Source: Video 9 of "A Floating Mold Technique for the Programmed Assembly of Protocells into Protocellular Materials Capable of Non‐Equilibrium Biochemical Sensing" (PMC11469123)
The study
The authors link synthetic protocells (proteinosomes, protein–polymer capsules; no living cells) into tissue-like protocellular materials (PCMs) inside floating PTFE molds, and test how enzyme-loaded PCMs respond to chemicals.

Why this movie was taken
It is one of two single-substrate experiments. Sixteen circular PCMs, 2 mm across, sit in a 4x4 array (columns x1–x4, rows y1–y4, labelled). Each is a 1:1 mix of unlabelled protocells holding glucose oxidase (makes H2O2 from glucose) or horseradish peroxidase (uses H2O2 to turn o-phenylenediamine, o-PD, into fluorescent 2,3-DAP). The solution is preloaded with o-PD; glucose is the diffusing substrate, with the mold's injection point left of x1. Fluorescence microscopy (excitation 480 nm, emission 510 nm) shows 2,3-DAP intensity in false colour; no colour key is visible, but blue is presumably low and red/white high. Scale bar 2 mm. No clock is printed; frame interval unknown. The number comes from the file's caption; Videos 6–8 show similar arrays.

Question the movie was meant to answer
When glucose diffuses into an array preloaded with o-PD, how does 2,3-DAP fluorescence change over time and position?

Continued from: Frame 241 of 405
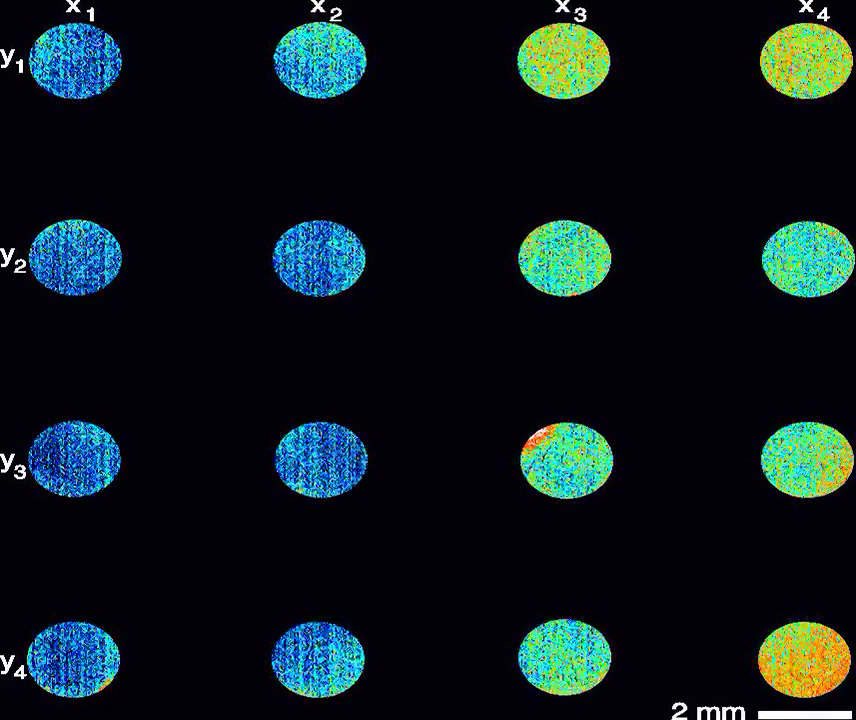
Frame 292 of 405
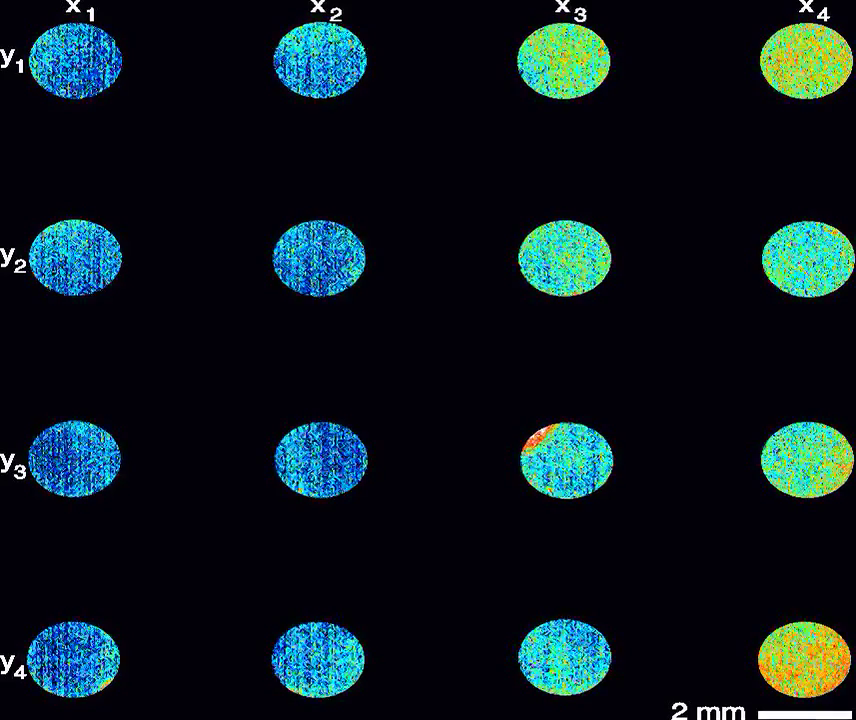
The array is winding down: 2,3-DAP loss now dominates through column x3 and is starting to reach x4. x3y1 dims most on its x2-facing side, as x3y4 did earlier, and both x3y4 and x3y3 outside its fixed patch sink further. x4y4 is still the strongest PCM, but it weakens on all sides; its outer side remains brighter yet loses slightly more than the side facing x3 and y3. x4y3's bright outer margin also softens, so the outer margins still hold the most product without being protected from loss. x4y1 holds close to its plateau.

x3y2 and x4y2 stay at moderate signal. x4y2 changes little, while x3y2 eases slightly on its x2-facing side, so these late responses seem to have crested low.

x2y1 still fades a little, while the rest of x1 and x2 only fluctuate near a low floor. No second wave appears there, so fresh o-PD is not visibly restarting synthesis. That fits o-PD depletion or peroxidase inactivation, though exhausted glucose cannot be excluded.

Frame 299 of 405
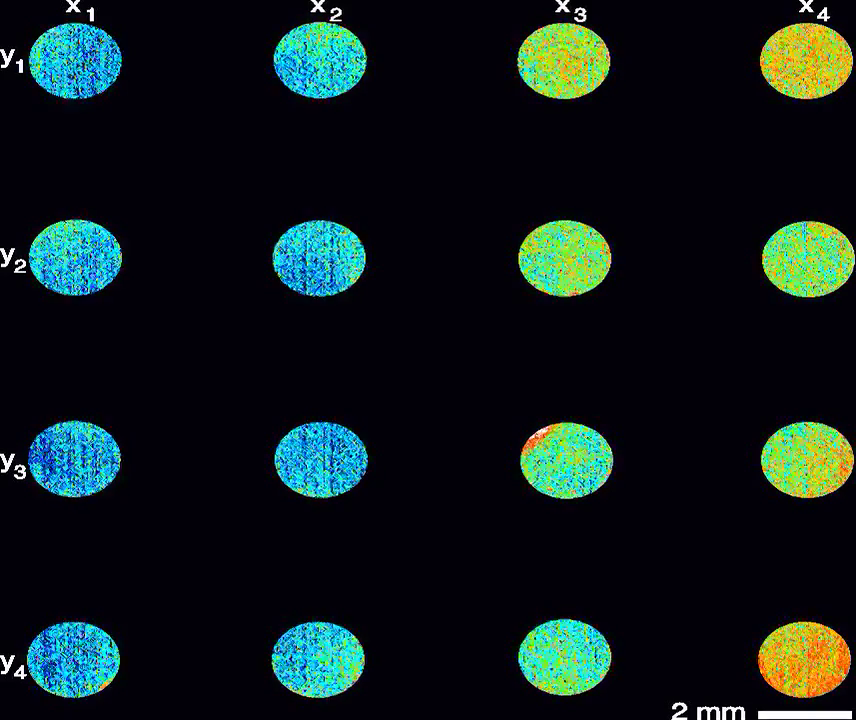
The cascade makes no clear advance here, and the run-down pattern is intact: 2,3-DAP still falls off from x4, with x4y4 strongest, through x3 to the nearly spent x1 and x2. For most of the interval the PCMs only fluctuate. Then, in the last frame step, all sixteen brighten together, including the x1 and x2 PCMs whose synthesis had apparently stopped.

Fresh glucose, H2O2 or o-PD would have to diffuse in, so it should restart synthesis first on one side or in the nearest column. No leading edge appears, and PCMs with very different histories rise at once. A shift in illumination or detection is therefore much likelier than renewed peroxidase activity, and my reading of no second wave stands.

The larger differences within single PCMs, such as x4y3's stronger outer margin, persist through the shift and remain better evidence of local chemistry than small changes in overall level.

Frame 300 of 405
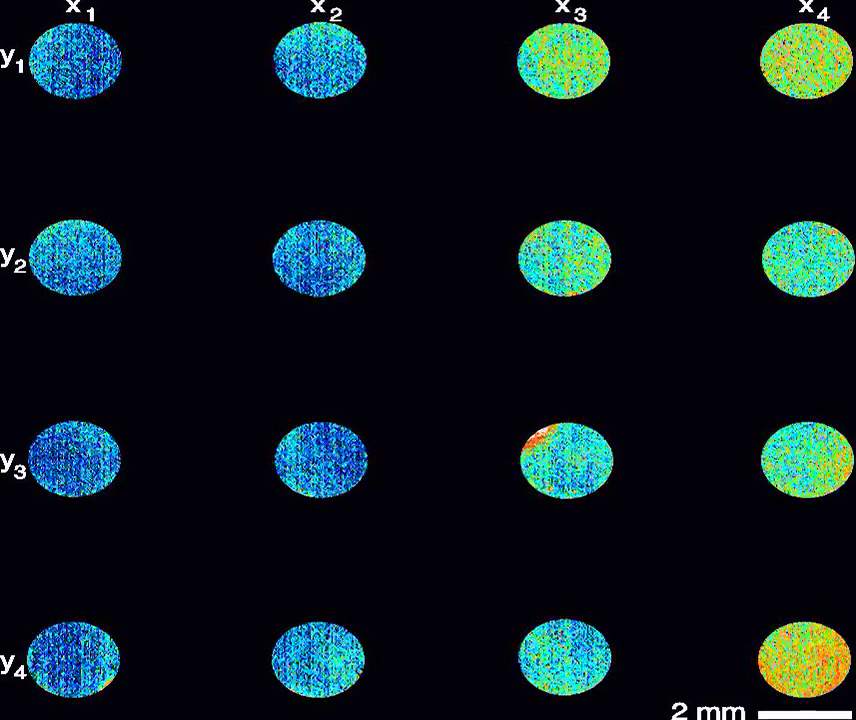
The cascade's chemical state has not visibly changed over this single frame step. All sixteen PCMs dim together, giving back the brightening seen one frame earlier, and spent x1 and x2 fall along with still-fluorescent x4. Real 2,3-DAP made by renewed peroxidase activity would have to diffuse out or break down, which should take longer and differ between PCMs, so this reversal supports a brief shift in illumination or detection.

The run-down pattern survives the flicker. x4y4 still holds the most product, x4y3 keeps its stronger outer margin, and x3 remains between x4 and the nearly spent near half, consistent with product lasting longest far from the injection point.

Weak side differences near the floor are less secure within any one frame: x2y3's slightly dimmer x3-facing side almost evened out in the bright frame and returns now. Such differences need to persist over many frames before they count as local synthesis or loss.

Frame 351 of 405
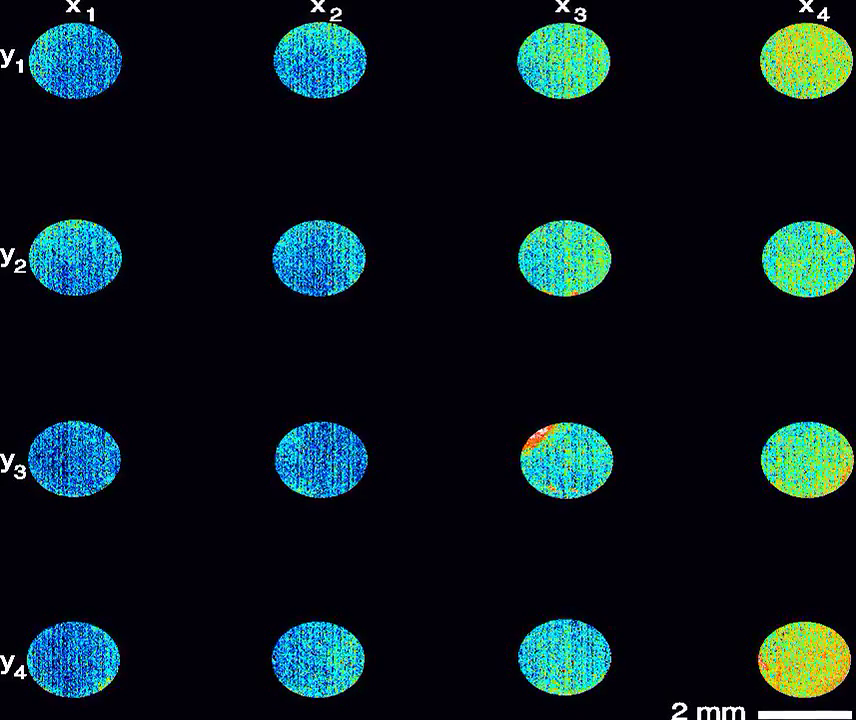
The cascade is winding down slowly, and 2,3-DAP loss is now clearer in x4y4. This PCM remains among the brightest but declines across several frames, and its strong outer side softens until the signal is nearly even. Spent x1 and x2 stay near their floor without dimming, so a shared illumination drop cannot explain this loss. Product is probably diffusing out faster than peroxidase replaces it. The outer margin therefore retained product only temporarily, as x4y3's softening outer margin also suggests.

x4y1 holds its signal, and x4y2 holds or gains marginally. Column x4 is thus becoming more even, perhaps through product exchange or weak residual synthesis in its late responders.

x3y1 fades modestly, and x3y2 stays lower toward x2 over many frames, so decline is probably entering this late responder too. x2y4 keeps slightly more product on its x3-facing side, consistent with residual product lasting longest away from the injection point. No new front appears. Small bright spots begin to form late in the interval on the y4-facing edge of x3y3 and the x3-facing edge of x4y4, too compact to be a front; product may be collecting there.

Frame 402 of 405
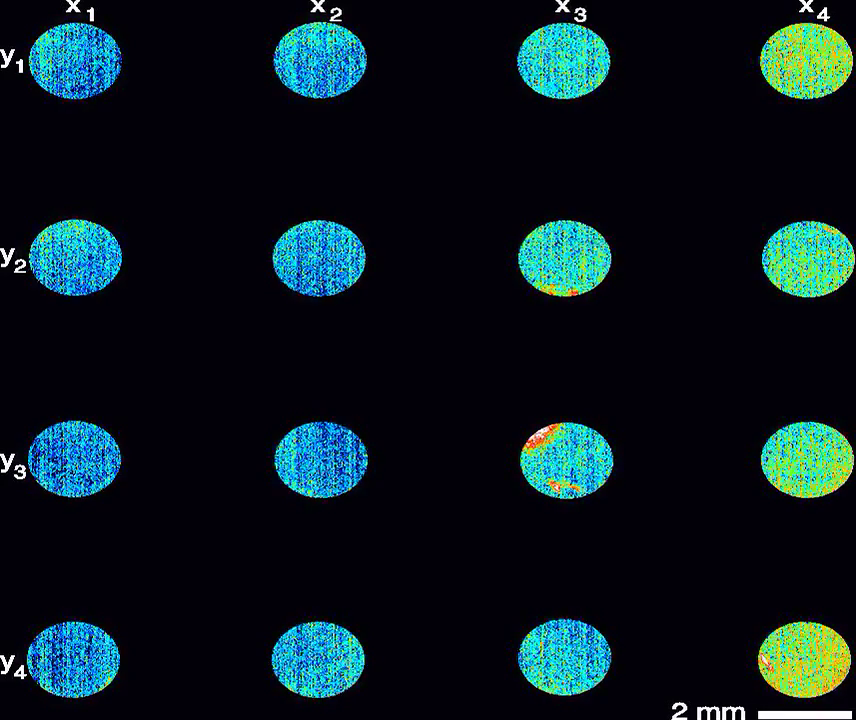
The near half is spent, and 2,3-DAP loss now slowly outruns synthesis in column x4 as well. x4y1, x4y3 and x4y4 weaken gradually, while x1 and x2 only fluctuate around their low floor, so a shared illumination drop cannot explain the loss. x3y1 fades and evens out; product is probably diffusing away without adequate replacement from o-PD or active peroxidase. x4y1 and x4y4 still hold the most product, so the far-end maximum persists and x4 is still winding down. No second wave appears.

Compact bright deposits behave oppositely. They grow on the y3-facing edge of x3y2, the y4-facing edge of x3y3 and the x3-facing edge of x4y4, without spreading as fronts, and the old x3y3 patch intensifies. They may be poorly soluble 2,3-DAP aggregating at edges, or locally oxidised o-PD; so the old patch may be a similar deposit.

x2y4 keeps its slightly brighter x3-facing side, as it has for many frames, consistent with residual product lasting longest away from injection. In x3y2 the difference between sides narrows, partly because the new deposit raises its x2-facing half.

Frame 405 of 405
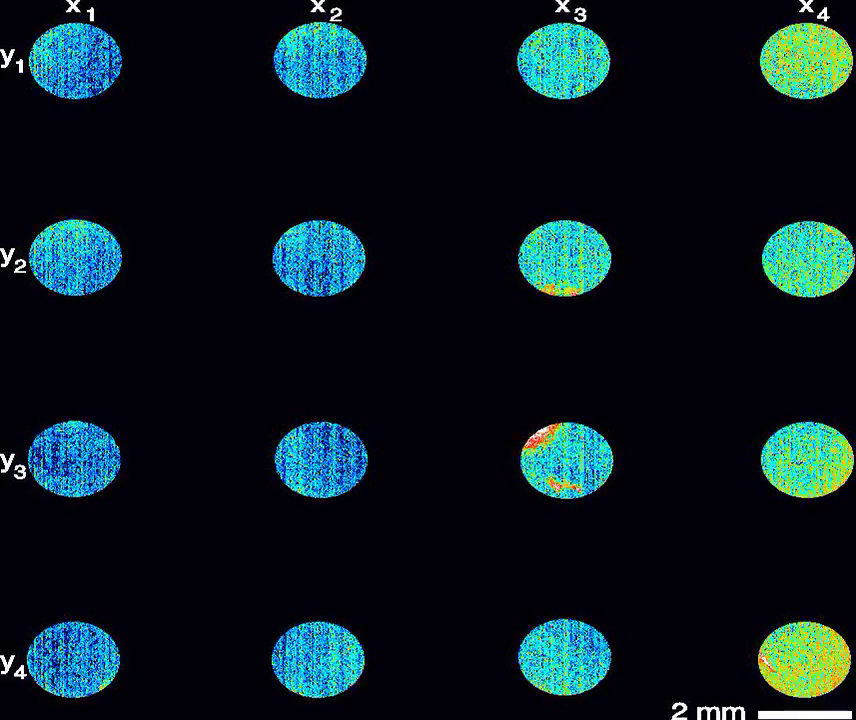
The cascade does not visibly change over these last three frame steps; the small rises and dips in x1–x3 reverse or match the flicker between frames. The movie therefore ends with x1 and x2 near their floor, x3 low to moderate outside its deposits, and x4 still holding 2,3-DAP, most in x4y1 and x4y4.

The compact deposits in x3y2, x3y3 and x4y4 stay in place without launching fronts, as expected of trapped or aggregated product rather than a spreading reaction.

Over the whole movie, glucose arrival turned position into timing: each PCM's signal rose, crested and, in most, fell, and the maximum moved from x1 through x2 to x4. Outer rows led in the far half, so distance from injection alone did not set the order. The fall probably reflects product loss after synthesis stops. Fluorescence alone cannot separate o-PD depletion from peroxidase inactivation, but the slower decline in the authors' array supplied with o-PD from the injection side (Video 8) favours o-PD depletion.

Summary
Each PCM couples two kinds of non-living protocell. Glucose oxidase turns glucose and oxygen into H2O2, which neighbouring peroxidase protocells use to oxidise preloaded o-PD to fluorescent 2,3-DAP. Arriving glucose should therefore trigger the signal, though only 2,3-DAP is imaged.

The array is near baseline at frame 1, apart from a patch in x3y3. x1 responds between frames 3 and 14, middle rows first. x2 follows, y2 and y3 from about frame 16, y4 by 24 and y1 by about 30–35, with product advancing from the x1-facing side and x2y4 strongest (peak near frame 50). Signal then falls behind the front: x2y2 and x2y3 are near baseline by frame 101. In the far half, outer rows lead: x4y4 and x3y4 begin by about frame 50, x3y1 by about 81, and x4y2 responds last, between frames 141 and 190. x4y4 is the brightest PCM from about frame 100; by frame 241 x3 is declining and most product is in x4. By frame 405, x1 and x2 are near their floor, x3 is low to moderate outside its deposits, and x4 still fluoresces. The decline probably reflects product loss after o-PD runs short, with peroxidase inactivation possible.

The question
The movie answers this partly. Position becomes timing: 2,3-DAP rises, crests and, in most PCMs, falls, and the brightest PCM shifts from x1 (to about frame 38) to x2 (to about 98) to x4. Fronts within x2 PCMs (frames 16–65) support glucose arriving from the injection side; in the authors' array with both substrates present throughout (Video 7), all PCMs start almost together and x2 shows no such fronts. The delay grows from about 13 frames between the middle rows of x1 and x2 to roughly 80 or more before those of x3, as expected if diffusing glucose is also consumed. Order is not set by column alone, because x4y4 brightens slightly before x3y4 and x4y2 lags until frames 141–190. Front speed and reaction rates are not measurable, since there is no clock or colour key, and shared flicker (frames 1–5, 299) and small steps obscure minor changes. The movie alone cannot identify why signal falls. Signal also falls to the floor without a front (Video 7), but much less in x1 when o-PD is supplied from the injection side (Video 8), which favours o-PD depletion if frame intervals are similar. Peroxidase loss remains possible, because excess H2O2 inactivates the enzyme and reducing substrate protects it (PMC10435507).

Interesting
1. Outer rows lead in the far half, and x4y3 fills from its outer, y4-facing side (frames 81–141). Glucose may travel around the mold edge or be consumed by middle PCMs. I am confident of the order, not the cause: Video 7 shows the same side biases in x4y3 and x3y4, and stronger outer rows, without any front, so uneven o-PD or oxygen supply or detection may shape where each PCM brightens. Tracer dye without enzymes, then arrays lacking the middle PCMs, would separate these.

2. In x2 the side that responds first also fades first (x2y2, frames 42–65; x2y4, frames 65–141; x2y1, frames 81–141), as expected if o-PD runs out or peroxidase fails behind the front. I am fairly sure of the pattern, unsure of the mechanism. Adding o-PD to faded PCMs, then fresh peroxidase if they stay dark, would test this; 2,3-DAP-loaded PCMs would measure washout and bleaching.

3. Compact deposits grow late at edges of x3y3 and x4y4 (from about frame 340) and x3y2 (from about 380) without launching fronts. They may be aggregated 2,3-DAP or other o-PD oxidation products. I am confident they appear, unsure what they are. The x3y3 patch, present from the start, fades by frame 10 and regrows from about frame 24; similar patches are present at the start of the sister arrays. Spectral imaging, solvent washing and enzyme-free PCMs could identify them.

